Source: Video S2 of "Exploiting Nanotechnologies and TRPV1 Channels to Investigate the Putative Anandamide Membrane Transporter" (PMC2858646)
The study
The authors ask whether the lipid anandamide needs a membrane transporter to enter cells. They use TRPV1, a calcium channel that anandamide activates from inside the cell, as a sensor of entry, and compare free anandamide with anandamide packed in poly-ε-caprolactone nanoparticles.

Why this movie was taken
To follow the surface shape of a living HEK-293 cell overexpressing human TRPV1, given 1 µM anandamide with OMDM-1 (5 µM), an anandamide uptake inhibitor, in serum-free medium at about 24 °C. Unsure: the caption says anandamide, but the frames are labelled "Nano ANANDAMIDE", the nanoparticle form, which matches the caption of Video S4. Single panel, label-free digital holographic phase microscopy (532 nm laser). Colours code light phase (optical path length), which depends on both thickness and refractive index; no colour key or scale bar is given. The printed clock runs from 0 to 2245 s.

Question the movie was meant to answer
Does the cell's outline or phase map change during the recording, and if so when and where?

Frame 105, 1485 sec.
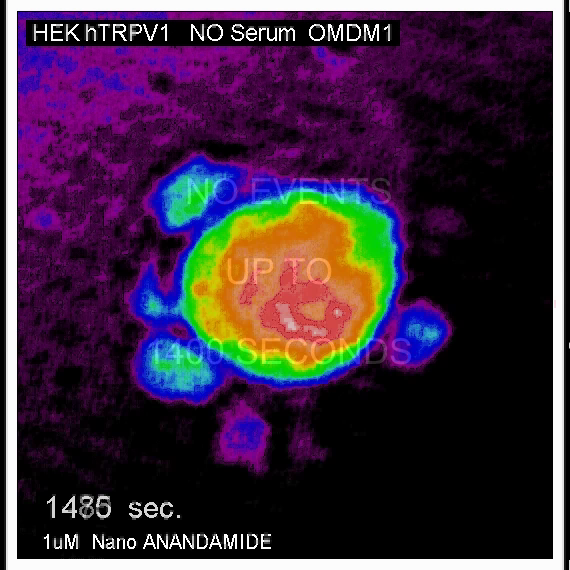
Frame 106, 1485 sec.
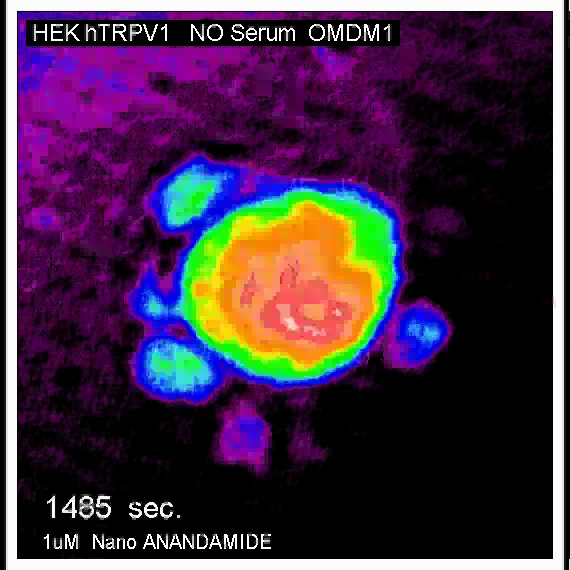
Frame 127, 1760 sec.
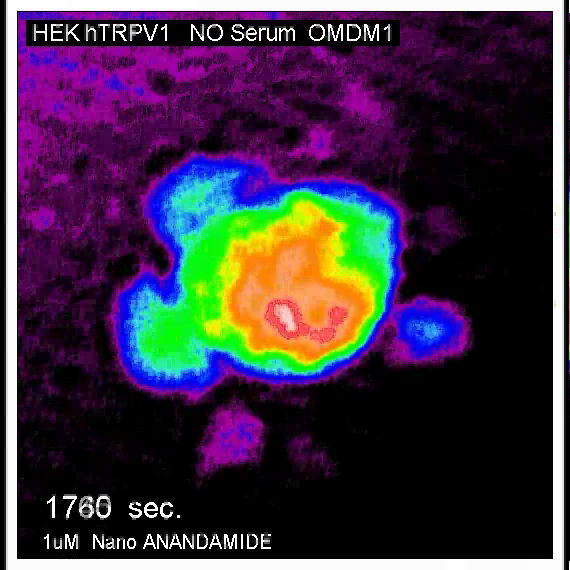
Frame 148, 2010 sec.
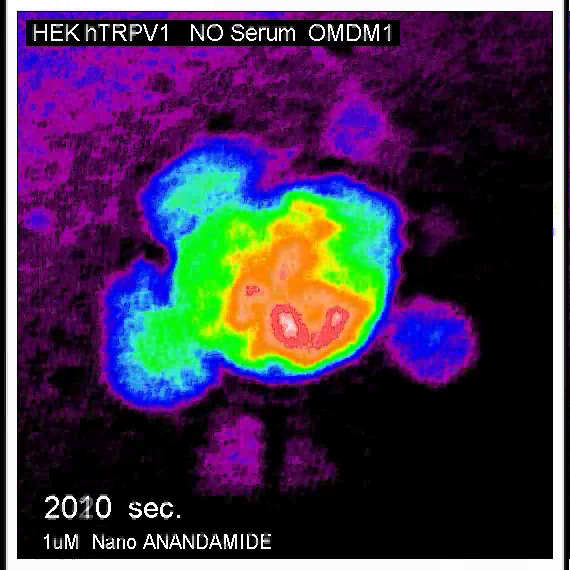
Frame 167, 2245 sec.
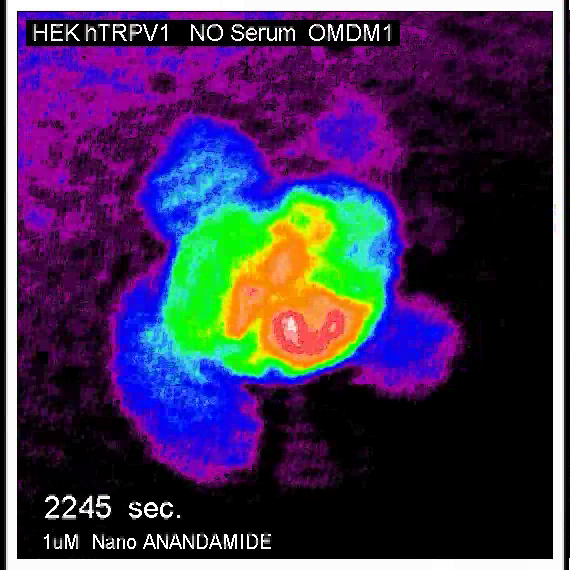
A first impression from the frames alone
A lobe takes over a neighbouring patch's space within one imaging step. Seen: the lobe and patch are separate at 2135 s. By 2185 s (2160 s in the notes) the lobe tip occupies the patch's place, the patch is gone, and the lobe is thinner. By 2245 s the outline is a smooth crescent. The second, fainter patch beside it is not taken over. Established: blebs can coalesce or start from the edge of an older bleb, while lamellar crawling is usually slower than this step. Inference: the patch was probably a membrane pocket linked to the cell below the phase threshold, and opening of that link let cytoplasm in. Because the recipient gained phase while the donor lost it, the event is a possible natural test of fluid transfer.

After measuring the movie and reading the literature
Swelling on a dosed cell absorbs neighbouring patch
In one cell, probably loaded with calcium, a membrane swelling first bridged to a faint patch beside it and then filled most of the patch's place within about 25 seconds, while its own far side flattened and a second patch nearby stayed put.

What cannot be settled comes first. Whether fluid passed from lobe to patch is untested: there is no colour key, no membrane or cytosol marker, and the before/after total runs from +9% to -14% with the colour scale assumed. This is one event in one cell, about one of four outlying objects, and 0 of 3 other movies show a clear takeover.

When TRPV1 opens, calcium enters and these HEK cells push out pale swellings; the source paper times their first appearance and no more. Here, more than ten minutes after swellings are first shown, a large lobe on the left flank takes over most of the place of a faint patch below the cell.

The event is real. Among 30 successive 25 s steps the largest area gaining phase had a median of 37 pixels; this step gave 5714. Gain in the new area, loss at the lobe's far flank and loss at the patch's outer corner all fall outside 17 null windows, while the second patch does not change.

It is not a single jump. Late frames are cross-fades of two recordings, shown by ghost digits in the clock. Unmixing frame 158 recovers a state at about 2145 s: a wedge from the notch touches the still visible patch. The same unmixing of eight other frames gives nothing similar there. Bridge first, fill second, within about 25 s.

Coalescence is the best reading. The lobe takes on the patch's right border over its upper part, and the patch's corner withdraws as the bridge forms. A fixed clump lying under the lobe should have kept that corner. One patch in Video S4 gains a visible neck within seconds, so a hidden link is plausible, though inferred. A bud merged with the same lobe earlier.

Two results count against the first reader's donor-recipient account. The wedge fills before most of the flank loss: the flank has made 0.13 of its final change when the wedge has made 0.38. And body totals fluctuate by far more than they changed at the event, so inflow from the body is open. A lobe simply spreading along the rim remains a serious rival.

The process is known in kind. Raising calcium with an ionophore enlarges blebs and makes them fuse; bleb inflow matched by retraction elsewhere is shown in germ cells. What remains is a label-free example of bridge-then-fill in a single cell. Raw phase maps, recorded at 10 frames per second, could decide it.

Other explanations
1. The lobe bleb expanded along the rim (cortex peeling, or inflow from the body) and covered or took up the patch with no prior link: 0.24. For: the wedge starts at the notch and precedes most flank loss. Against: inherited right border and corner loss while bridging.
2. Debris or nanoparticle clump hidden or swept: 0.06. Against: the corner lost phase beyond null, patches change level over time, a similar patch gains a neck in S4. A swept clump is not fully excluded.
3. Display, dissolve, codec or drift artefact: 0.03. Against: 154 times the median step, persists to the end, second patch unchanged, control unmixing clean. The patch's straight edges may still be codec blocks or fringes.
4. Actin-driven crawling: 0.02. About 55-60 px in 25 s; no scale bar, so speed is of order 0.2 um/s only if the body is about 15 um wide (assumed). Fast for crawling, not decisive.

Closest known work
Nearest: PMC7817837 (opened by keyword): calcium ionophore in DLD1 cells enlarged blebs, prolonged expansion and made all blebs eventually fuse, with arrowheads on fusing blebs. Same: raised calcium, large blebs, fusion. Different: cell type, trigger, fluorescence; passages read do not describe a far flank losing content.
PMC6391022 (opened by keyword): in zebrafish germ cells cytoplasm flows into a growing bleb while distant parts retract and cell volume is unchanged. Same: gain here, loss there. Different: not between merging blebs.
PMC5709380 and PMC13083957, opened by keyword: bleb growth models and mechanism; no merger passage found.
PMC2858646: the source. Charras 2008 was not retrieved, not tested.
Left as new: only the bridge-then-fill sequence with flattening of the far flank, label-free, in one TRPV1-HEK cell.

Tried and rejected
Phase conservation as a decisive test: rejected, the total moves from +9% to -14% with assumed colour scale. Unchanged body mean as evidence against inflow from the body: withdrawn, body null SD 2382 exceeds the event value. Simultaneous gain and loss: came out against, the flank lags. Within-one-step jump: rejected by the ~2145 s state. Automatic patch counting: failed. Repeat search in S1, S3, S4: no clear takeover. No TRPV1-blocked or untransfected movie is supplied, so absence in controls is untestable. Front speed in real units: not claimed, no scale bar. Frame 158 misfit to its neighbours' blend (residual 12.8 at the junction against 2.7-3.7 in frames 148-156) is only supportive, since misfit grows with the size of change.

